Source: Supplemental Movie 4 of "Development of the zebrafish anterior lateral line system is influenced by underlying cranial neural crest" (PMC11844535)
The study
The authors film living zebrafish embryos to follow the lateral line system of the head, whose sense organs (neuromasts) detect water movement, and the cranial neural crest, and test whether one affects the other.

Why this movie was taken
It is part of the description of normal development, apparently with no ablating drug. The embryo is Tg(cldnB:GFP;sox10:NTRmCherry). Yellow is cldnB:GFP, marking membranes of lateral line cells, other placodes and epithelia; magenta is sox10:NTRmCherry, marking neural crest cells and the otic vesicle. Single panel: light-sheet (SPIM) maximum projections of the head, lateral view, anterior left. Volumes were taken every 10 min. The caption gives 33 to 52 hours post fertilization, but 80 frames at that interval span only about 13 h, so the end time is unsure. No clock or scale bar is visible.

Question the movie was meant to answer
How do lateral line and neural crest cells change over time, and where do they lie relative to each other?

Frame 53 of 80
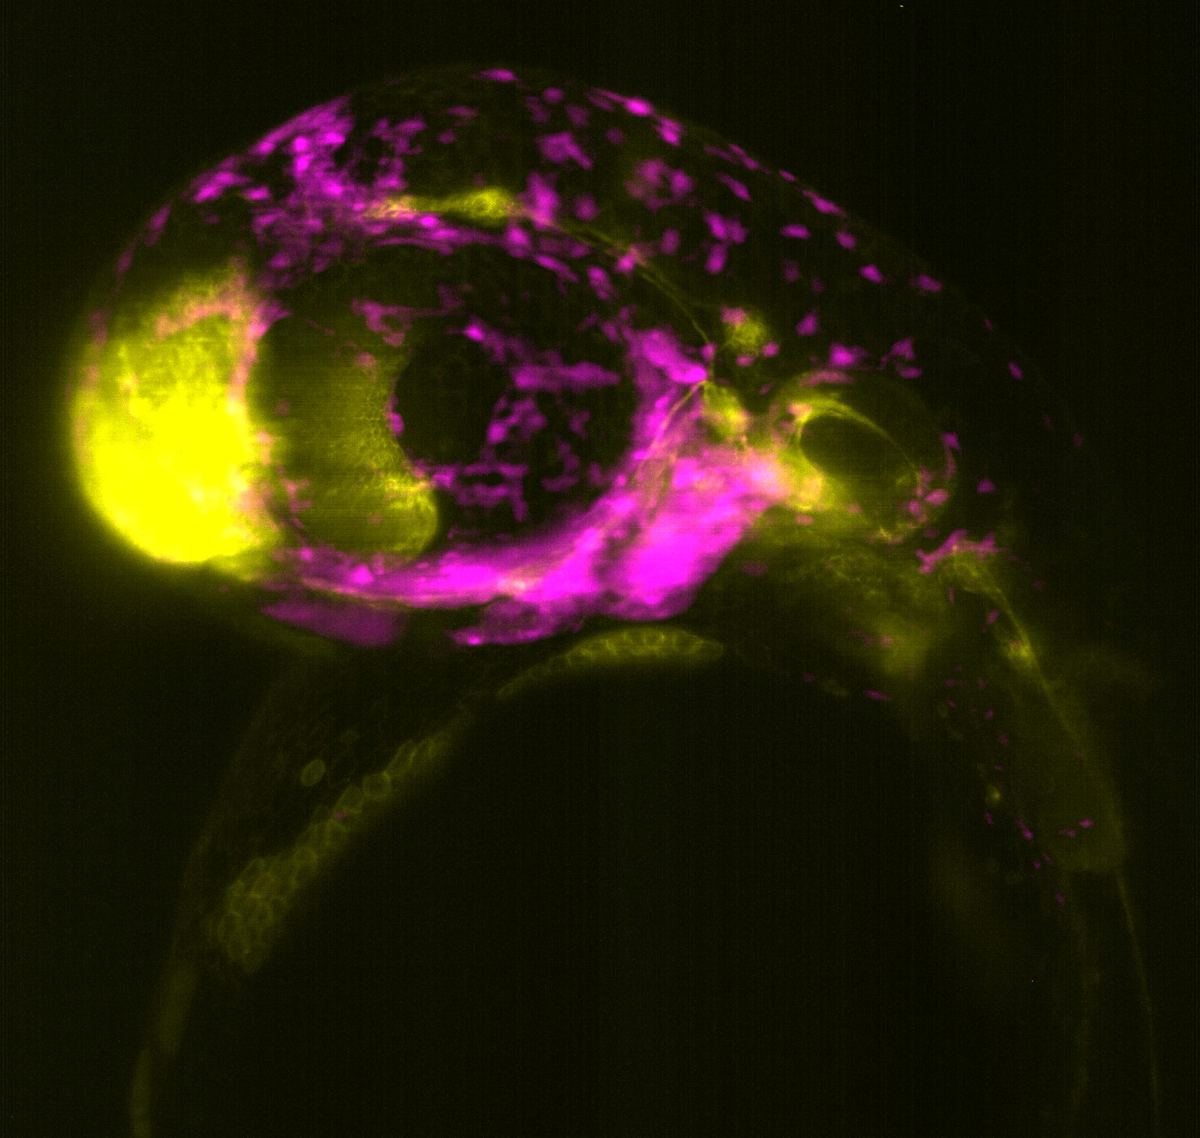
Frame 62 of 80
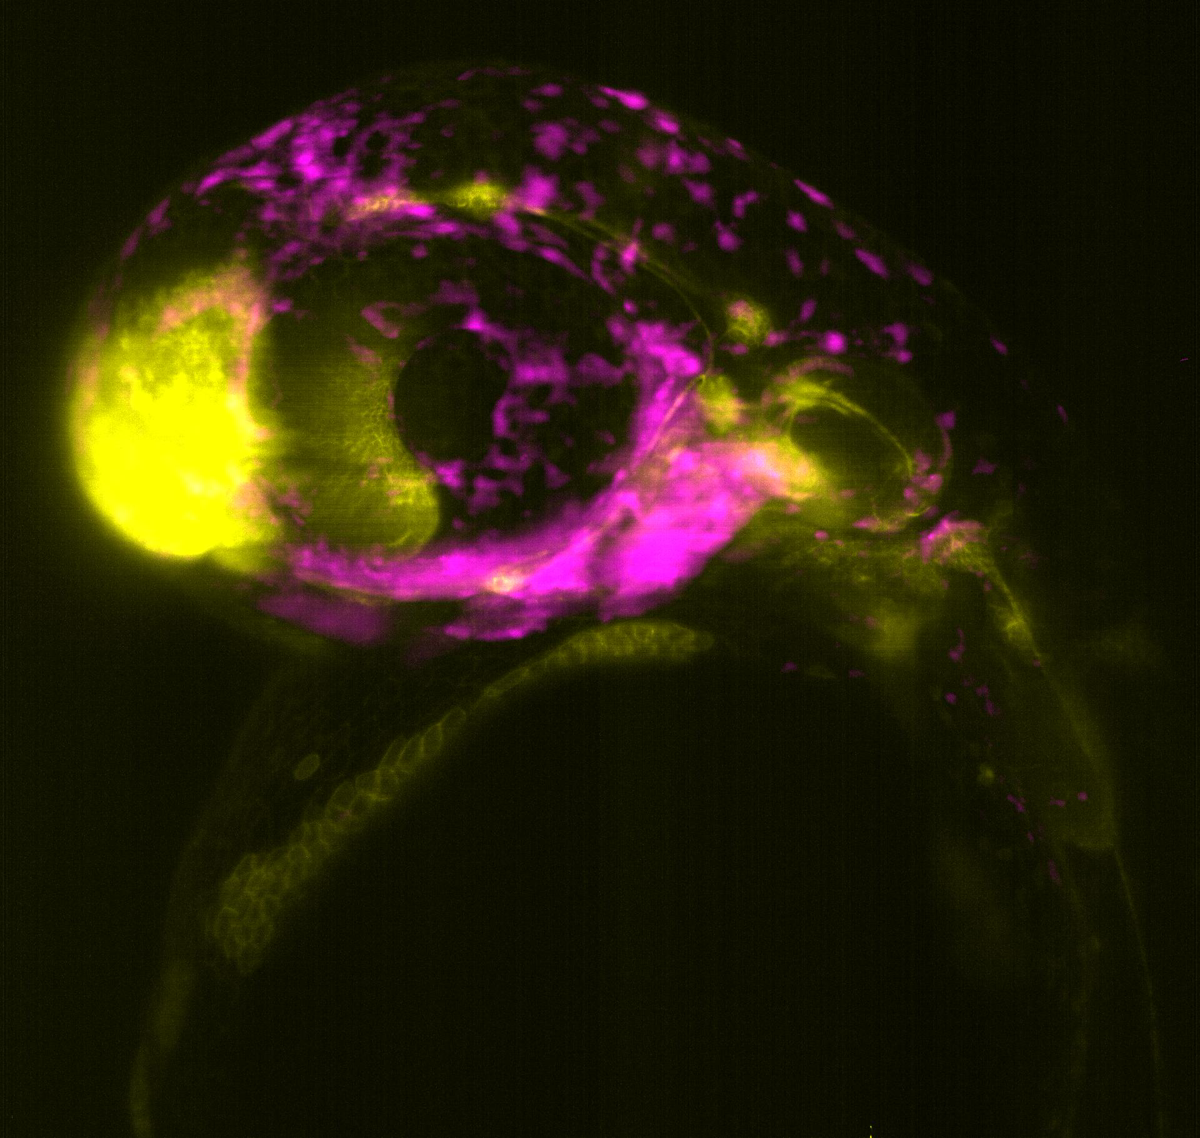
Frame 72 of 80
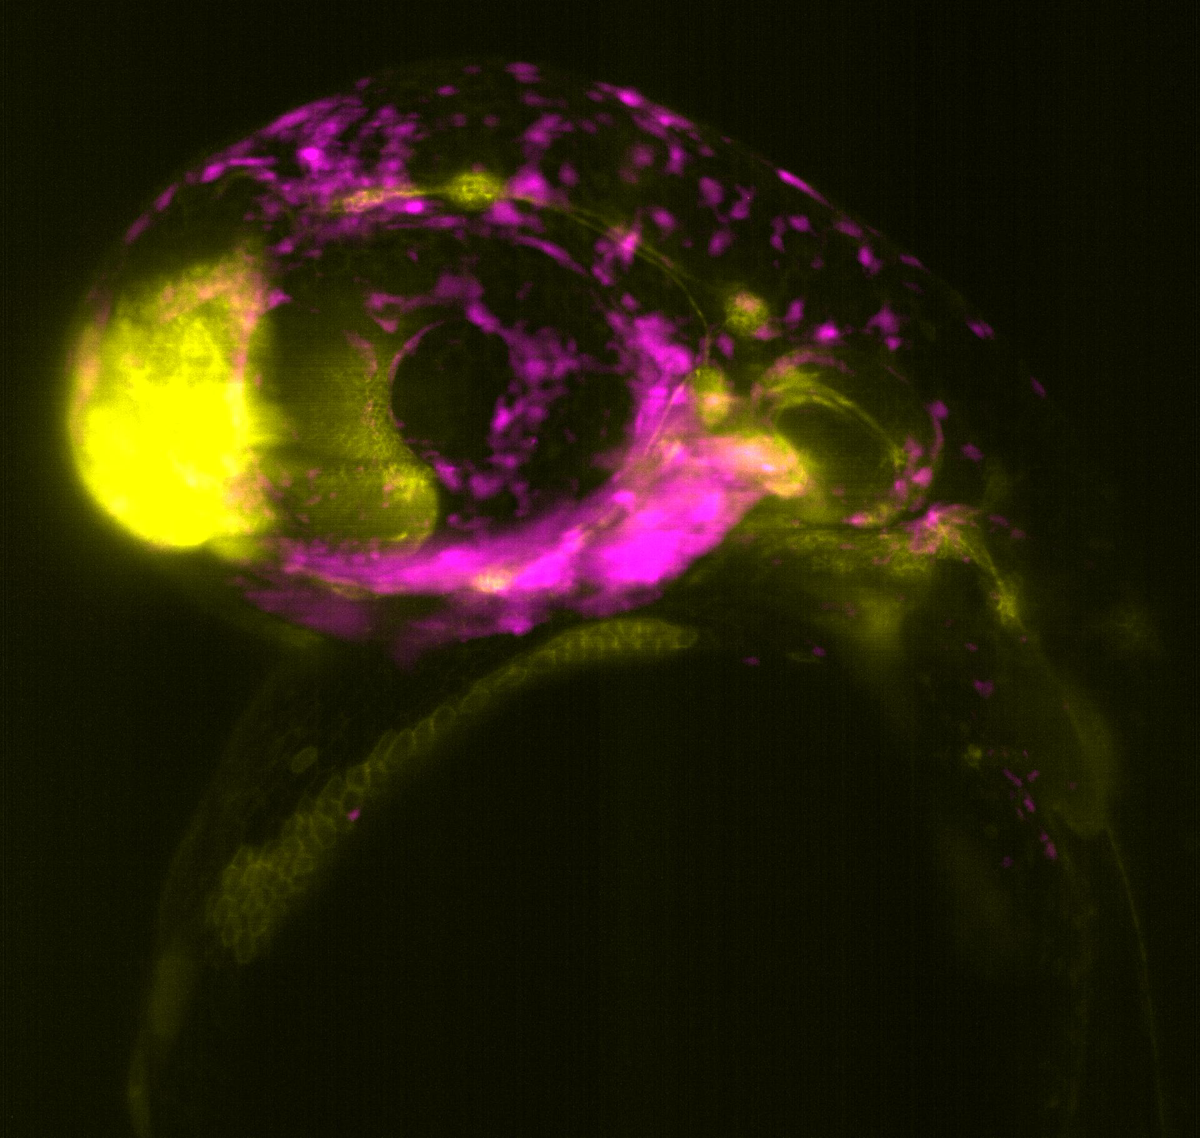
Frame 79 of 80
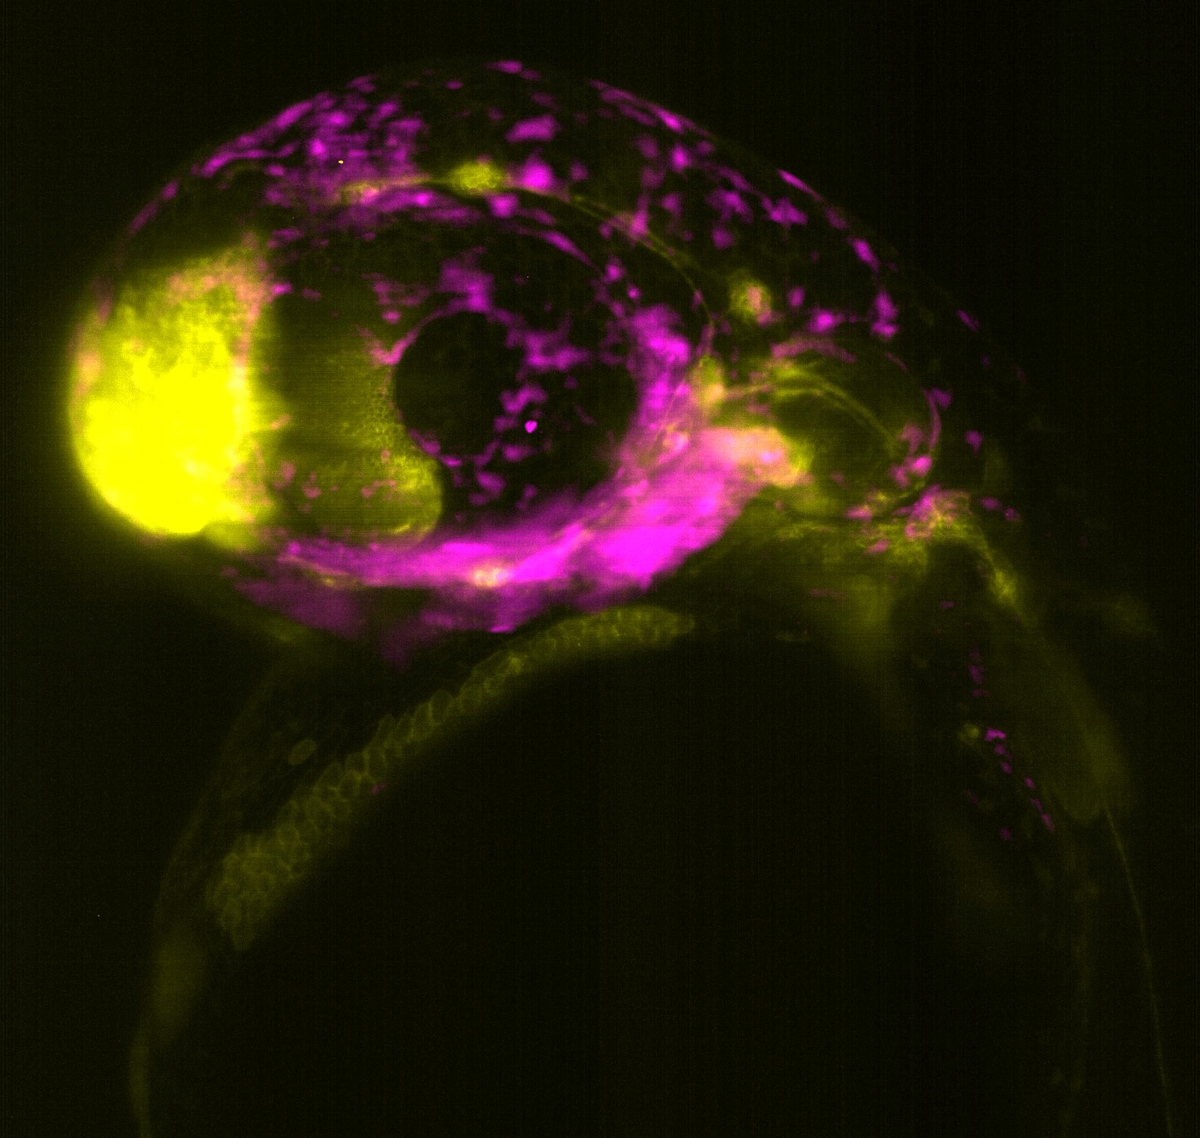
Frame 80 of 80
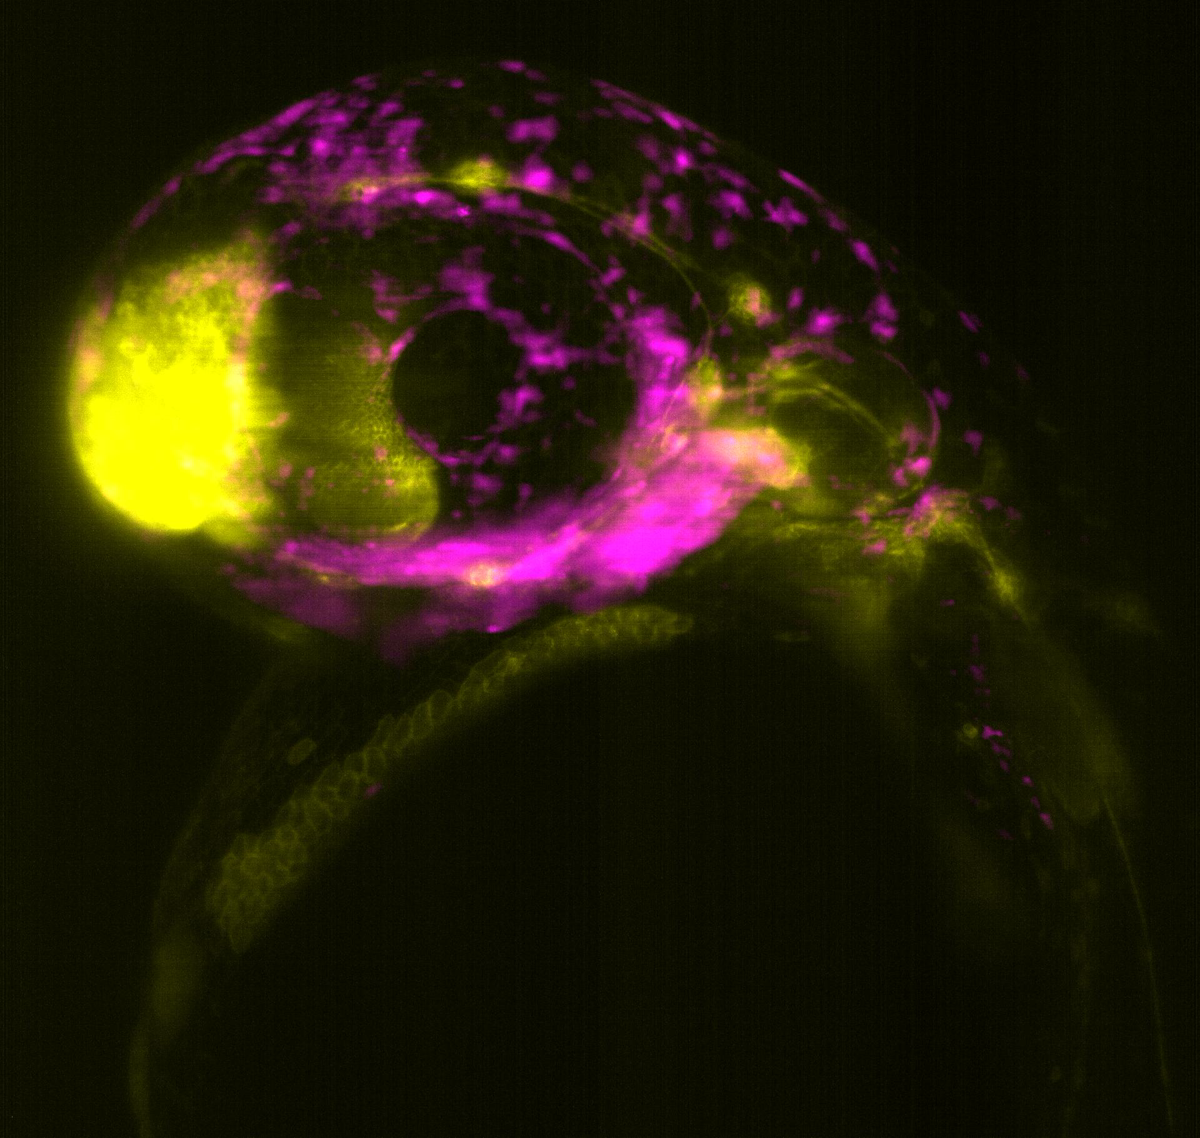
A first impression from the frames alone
Sox10:NTRmCherry signal appears inside or over the possible otic neuromast and stays. Until about frame 50 the cluster looks almost purely cldnB:GFP, with crest cells beside it. From about frame 57 a spot of sox10:NTRmCherry lies within its outline in most sampled volumes to the end, while free crest cells nearby move around. A passing crest cell would be expected to leave within one or two volumes. Possible sources are a glial cell arriving with the nerve, a crest-derived or pigment cell settling under the organ, an invading cell, or reporter switched on in a neuromast cell. A crest contribution to neuromasts would bear directly on how the two tissues are related. The projection cannot separate inside from above or below.

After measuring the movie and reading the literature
A crest cell creeps onto a sense organ
In one zebrafish embryo, a neural crest cell beside a young sense organ near the ear creeps onto the organ's outline and overlaps it for the last five hours of the movie, but the flattened images cannot show whether it lies inside, above or below the organ.

The decisive test cannot be run: only projections exist, so whether the crest cell is inside, above or below the organ is untested. All that follows concerns one cell at one neuromast in one embryo.

The cluster is otic neuromast O1. Crest signal lies within its outline in 29 of 29 volumes from frame 52 to the end, about 4.8 hours. It is not bleed-through, since the equally bright cluster had none in frames 33 to 43.

It does not switch on there. A crest cell beside the nerve stretches round the anterodorsal rim at frames 43 to 46, then shifts over the organ from 25 pixels in front of its centre to 5 behind. The weakest link is between frames 72 and 73, where an 8-pixel step and a brightening leave a swap of two cells possible.

The first reader argued that a passing cell would leave within one or two volumes. That premise fails. Crest here is slow: this cell's 1.03 pixels per frame compares with about 0.7 for 12 other linked blobs, 3 of which are faster. Among about 20 non-overlapping control discs without a neuromast, a median of 8 hold crest for 24 or more volumes and 5 for 29 or more.

Some measurements go the other way. The cell slows on the organ, to 0.49 pixels per frame in frames 58 to 63, and is never seen to leave. Only about 2 of 20 control discs have so long a run reaching the last frame. I therefore no longer say that it crosses. Green signal under the patch is higher than around it in 29 of 31 frames, beyond crosstalk, but the same positions were already brighter before the cell came (medians 7.0 and 6.8). Relative to that baseline the change is mixed: lower in frames 62 to 64, higher in 6 of 7 frames from 70 to 76.

Supporting context is thin but consistent. O1 in one 37-hour confocal view has no visible red cell inside, and one 48-hour embryo has Sox10 nuclei at the O1 rim. SO2 in this movie shows rim contact only. No other movie can test repetition.

The best reading is a crest-lineage cell, perhaps glial or pigment precursor, overlapping O1 from outside, probably beneath; location and identity are inferred. The source paper, the nearest work opened, already reports close apposition through this period, citing this movie. Known invaders of neuromasts are skin-derived pairs. What remains new is a single track, which only the original stack could make interesting.

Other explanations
Glial precursor of the O1 nerve twig (an identity, compatible with the best explanation if outside the organ): about 20% as identity; for, it starts at the nerve and slows on the organ; against, it goes round the anterodorsal rim and drifts across. No glial marker. 
Pigment-lineage or other crest cell: also compatible, not separable here. 
True entry into O1: about 6%; for, residence to the end, slowing, GFP rise in f70-76; against, pace within the range of neighbours, common dwell times, no consistent GFP change. A test needs optical sections. 
Swap of two crest cells at frames 72-73: about 20%; it would make this two shorter visits and does not rescue entry. 
Reporter onset in an O1 cell: about 1% for the start, because the patch tracks back to outside; onset at f73 is not formally excluded. 
Skin-derived neuromast ionocyte: below 1%; those come as pairs from basal skin. 
Bleed-through or display: below 1%; mCherry is 0 in f33-43 at equal GFP.

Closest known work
PMC11844535 (source, opened) is nearest: same embryo, close apposition of crest and neuromasts already reported. What is left as new is only this one cell's track and about 4.8 h overlap with O1. 
PMC11528218 (opened): cells do invade zebrafish neuromasts, but as pairs of basal-skin-derived ionocytes. 
PMC4823859, PMC5617629, PMC12824826 (seen only as search results, not opened): Schwann cells and lateral line progenitors; medaka border cells from skin; innervation of the anterior lateral line. Leads, not tests.

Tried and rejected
First crop centred on the lateral line ganglion, set aside after locating O1. Reporter onset at the start rejected by back-tracking. Bleed-through rejected. 'Green is the same under the patch as around it', in my first draft, was wrong: 29 of 31 frames are higher. Crosstalk does not explain it, the position-matched baseline does on the whole. My word 'crosses' is withdrawn, because the cell never exits. Falling mCherry (30,445 to about 14,000) is dropped as depth evidence: at f46 the segment may include neighbouring signal, and shape change explains it equally. Overlapping control disks were replaced by non-overlapping ones.

